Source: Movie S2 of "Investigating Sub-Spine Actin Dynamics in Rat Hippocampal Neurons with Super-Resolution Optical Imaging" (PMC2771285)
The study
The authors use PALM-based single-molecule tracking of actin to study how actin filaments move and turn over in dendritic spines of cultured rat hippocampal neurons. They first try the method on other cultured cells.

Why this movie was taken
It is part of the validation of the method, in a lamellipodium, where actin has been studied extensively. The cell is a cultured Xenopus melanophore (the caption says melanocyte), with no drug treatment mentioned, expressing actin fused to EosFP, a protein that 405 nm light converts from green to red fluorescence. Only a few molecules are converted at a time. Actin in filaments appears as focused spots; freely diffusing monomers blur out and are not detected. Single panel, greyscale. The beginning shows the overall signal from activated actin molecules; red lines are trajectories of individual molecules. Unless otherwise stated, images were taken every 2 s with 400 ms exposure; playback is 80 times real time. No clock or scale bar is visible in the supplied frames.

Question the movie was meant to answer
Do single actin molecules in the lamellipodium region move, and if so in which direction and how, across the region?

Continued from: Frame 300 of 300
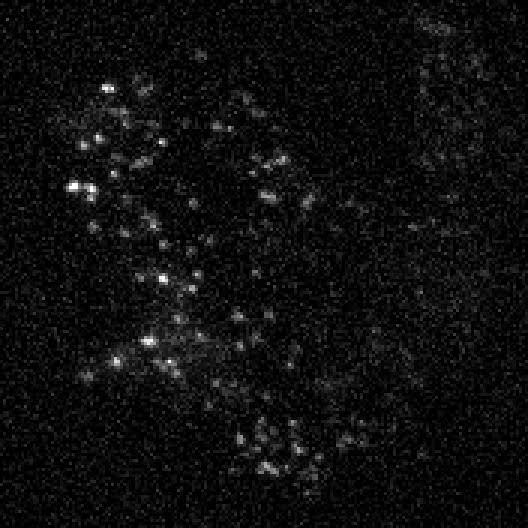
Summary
The lamellipodium is a thin actin sheet whose filaments, in other cells, grow at barbed ends facing the membrane and are moved rearward by membrane resistance and myosin pulling. Sparse actin-EosFP conversion shows filament-bound subunits riding in that network. The first 50 frames are one still image, so the recording itself runs from frame 51 to 300, about 8.3 min at 2 s per frame; times here count from frame 51. Inward creep is visible within 16 s (frame 59) and converges from differently oriented edges by about 30 s (frame 65). It persists to the end, at roughly one spot width per 20 s in the upper and central outer sheet and slower at the lower-front tip.

The margin is not steady. The central front loses its sharp outer subunits by about 65 s (frame 83), refills at about 290–330 s (frames 196–215) and then recedes again. The lower-front tip extends by four or five spot widths by about 200 s (frame 151). Beside it a notch opens from about 210 s (frame 157) and stays empty in its outer part from about 270 s (frame 186); later the lower flank draws in, leaving the tip as a spike. Flow continues throughout, so local assembly probably decides where the edge advances or withdraws. Subunits appear and vanish through conversion, blinking, bleaching or filament turnover, which cannot be separated. Assembly, myosin force and disassembly were not measured.

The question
Yes, the movie answers direction clearly and mechanism only partly. Nearly every persistent subunit in the front moves inward from its nearest edge, in small, fairly steady steps lasting tens of seconds. Frame 1 gives only the axis; the intervals ending at frames 59, 65, 92, 102, 142 and 300 give direction, and the converging paths, with interior spots nearly still, argue against stage drift. Neighbours often keep their spacing (frames 119, 129, 284, 300). Across the region, flow is similar over much of the outer sheet and then drops to about a third or less in the interior (frames 102, 111, 170), with local exceptions (frames 92, 119, 256). In spreading fibroblasts such a drop is abrupt and coincides with nascent adhesions [PMC2535565]. Without a scale bar I give no absolute speeds, and single steps are smaller than the localisation error.

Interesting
1. After the central front refills, its subunits run inward up to about twice as fast as the upper front (frames 200–237), while the lower tip flows more slowly than either. Fresh network may be less gripped by adhesions, or an edge may have settled back into focus. Confidence: high that speeds differ, low for the cause. Test: track actin alongside labelled paxillin and a membrane marker, then perturb integrin binding.

2. Some tracks are long: one at the outer upper corner can be followed for about 176 s (frames 205–293). In other lamellipodia nearly a third of filaments last under 10 s [PMC5539652]. Some filaments here may be much longer-lived. Confidence: moderate, since further molecules could take over a track. Test: compare track durations with bleaching in fixed cells, with faster exposures, and with cofilin depletion.

3. The lower-flank actin cluster, which holds compact, tangled tracks in frame 1, keeps its place to the end although it dims, yet its subunits creep inward more slowly than the nearby flank. A hazier patch beside it takes a ring shape at about frames 99–108 and has largely dispersed by about frame 150. The cluster could be adhesion-linked, podosome-like or a thick fold. Confidence: high that its position persists and its subunits move slowly, low on identity. Test: TIRF with vinculin and cortactin markers, plus three-dimensional imaging.

